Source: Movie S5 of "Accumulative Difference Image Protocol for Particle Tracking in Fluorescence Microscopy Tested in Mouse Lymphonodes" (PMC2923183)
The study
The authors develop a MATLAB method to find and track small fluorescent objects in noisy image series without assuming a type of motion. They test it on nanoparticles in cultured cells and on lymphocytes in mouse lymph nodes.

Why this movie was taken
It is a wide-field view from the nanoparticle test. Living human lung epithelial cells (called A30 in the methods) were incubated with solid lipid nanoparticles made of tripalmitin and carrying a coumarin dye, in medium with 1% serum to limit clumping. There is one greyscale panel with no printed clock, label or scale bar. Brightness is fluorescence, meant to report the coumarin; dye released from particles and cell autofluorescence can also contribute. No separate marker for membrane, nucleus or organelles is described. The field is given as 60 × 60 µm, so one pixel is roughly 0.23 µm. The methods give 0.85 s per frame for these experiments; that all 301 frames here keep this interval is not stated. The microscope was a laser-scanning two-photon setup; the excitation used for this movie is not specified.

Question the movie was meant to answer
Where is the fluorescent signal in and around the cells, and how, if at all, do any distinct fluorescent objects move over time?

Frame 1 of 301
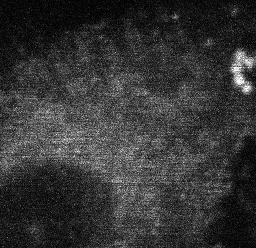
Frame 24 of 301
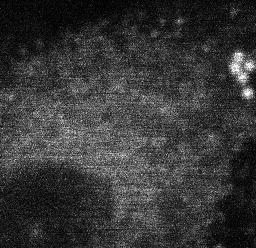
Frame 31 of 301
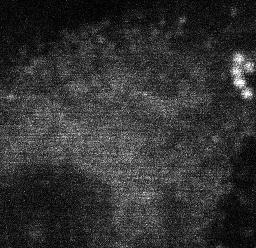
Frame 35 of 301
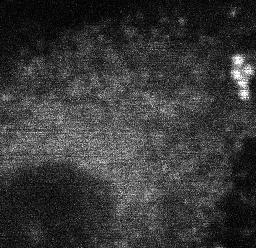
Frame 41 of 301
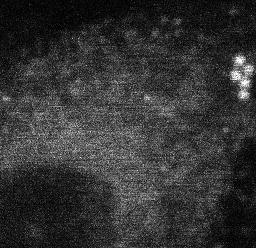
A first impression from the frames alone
A 'docked' far-margin spot creeps inward throughout the movie, at a rate that would suit cortical flow. Frames: comparing the whole series, this persistent spot appears to shift steadily by about 1.5-2 µm (my eye estimate at the quoted scale), inward and along the margin, while the nuclear edge and the patch inside the nucleus stay put. The notes call it still because each short interval hides the drift. At 0.85 s per frame this is only several nm/s. Established knowledge: actin in the lamella of spread cells flows rearward at several nm/s to tens of nm/s, and particles bound to the surface or cortex can be carried by it. Inference: this spot may report slow cortical flow, on which the faster hops of other objects are superimposed. Slow edge retraction or substrate creep are alternatives.

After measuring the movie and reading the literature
One faint edge spot creeps toward the nucleus
In one lung cell, one faint fluorescent dot in the dim fringe slid steadily about 2 micrometres towards the nucleus while the cell body hardly moved, and a second movie of the same cell probably shows the same dot pausing before it set off; what pulls it was not tested.

What cannot be shown comes first. The cause of this motion is untested: no actin or membrane label, no inhibitor, no depth information, and no second cell. The test for shared flow, whether neighbours move too, came out against a sheet in Movie S5 and mixed in Movie S4. The finding is one spot in one cell.

The motion itself is real. The faint spot at the upper right of S5 can be fitted in every frame and moves about 2.2 um at the stated scale. Seventeen of 19 block steps point forward, spread across the track is narrow and constant, and no simulated random walk went as far. The nucleus stays within 0.7 px; other parts of the field shift by 1-2 px, but not in the spot's direction. The patch inside the nucleus is not still, as the first reader believed; it moves 2 px, the opposite way. Planted static spots stay put, though planted drift is read with up to about 25% error. The spot is the only straight mover among 41 features, and its heading is within 18 degrees of the nucleus.

Movie S4 shows the same cell at half zoom. A faint spot there pauses until about frame 120 (95% range 105-125), then creeps straight to the nucleus at about 11 nm/s. I infer it is the same spot. The S5 track starts 0.8-1.1 um beyond the S4 end, so an unrecorded gap is needed, and the order of the movies is not documented. I found this dot by searching near the expected place, so the match was not blind.

Is it cortical flow? In S5, 1 of 6 fringe features moves inward by more than 0.5 um; the band 4 um away stays. In S4 after the onset, 3 of 5 do, two of them erratically, and 2 of 5 move out. Attachment to one thin process or a small piece of cortex, or shortening of such a process, fits better than a flowing sheet. I cannot separate them. The reader's idea that fast hops of other objects ride on the flow has no support.

The nearest known work is viral particles drawn inward on HeLa protrusions, about four times faster and with actin shown. Lamellum flow spans this speed, but scale and clock are uncertain here. The paper mentions some long-time directional motion for another object and, in the text, Figs 1-6 and supplement page viewed, does not treat this spot. This is a well-measured single case of a known kind.

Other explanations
1. Retraction of a local thin process or veil that carries the spot (about 30%). For: onset after pause; one line; 2 other S4 fringe dots also move inward. Against: the nearby faint band holds still in S5; process not resolved.
2. Pushing, pulling or ownership by the neighbouring cell at upper right in S4 (about 12%). For: motion is away from it. Untestable: its registration hit the search limit.
3. Slow transport or tethered drift of an internal endosome (about 10%). For: the authors think bright spots are likely endosomes. Against: far slower and smoother than usual motor runs (established knowledge).
4. Stage or focus drift, bleaching, fit bias (about 2%). Against: checks. The field does shift by 1-2 px, but not in the spot's direction.
5. Random walk (about 1%). Against: a check.
Scale and clock: nucleus would be about 38 um wide at the stated scale (inference), and Fig. 2 labels times 0' to 60', so absolute speed may be wrong; any speed match to actin flow is weak evidence.

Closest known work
PMC2518865 (opened), nearest: HPV pseudovirus on HeLa cells shows stationary, slow-drift, random and directed states; directed runs on protrusions at 2.2 um/min with actin retrograde flow, blocked by blebbistatin. Same: one-way inward run at the cell edge beginning from another state. Differs: about four times faster, actin seen and perturbed, 242 particles, whereas here 1 spot and no label. Its slow-drift class may fit as well as its directed class.
PMC2535565 (opened): lamellum flow 0.05-2.5 um/min in fibroblasts and melanoma. Same: speed range. Differs: actin itself.
PMC2923183 (source, opened): general remark on long-time directional motion; this spot not tracked.
PMC5299216 (abstract only): beads carried rearward on lamellipodia.
PMC12849310 (abstract only): counter-case, surface particles do not move over flowing cortex in detached Dictyostelium.
Left as new: only this instance, a coumarin-SLN cell with one faint spot creeping after a pause.

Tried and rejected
Drift, fit bias and random walk: tested, not supported. Sheet-like inward flow: came out against in S5 (1 of 6 fringe features), mixed in S4 (3 of 5). An earlier claim that neighbouring dots never follow was dropped after S4 gave 2 partial followers. An earlier onset of about frame 145, read by eye from the table, was corrected to 120 by a change-point fit. An earlier near-exact meeting of the S4 and S5 tracks was corrected to a 1.7-2.3 px gap. The bright wandering S4 spot at (226, 37) was rejected as the same object. The S4 spot was found after searching 31 faint dots, so its choice was guided by position and the agreement is not blind. Neighbour-cell and veil registration in S4 was unreliable. S4's last frame is partly blank and was left out. First registration script failed.

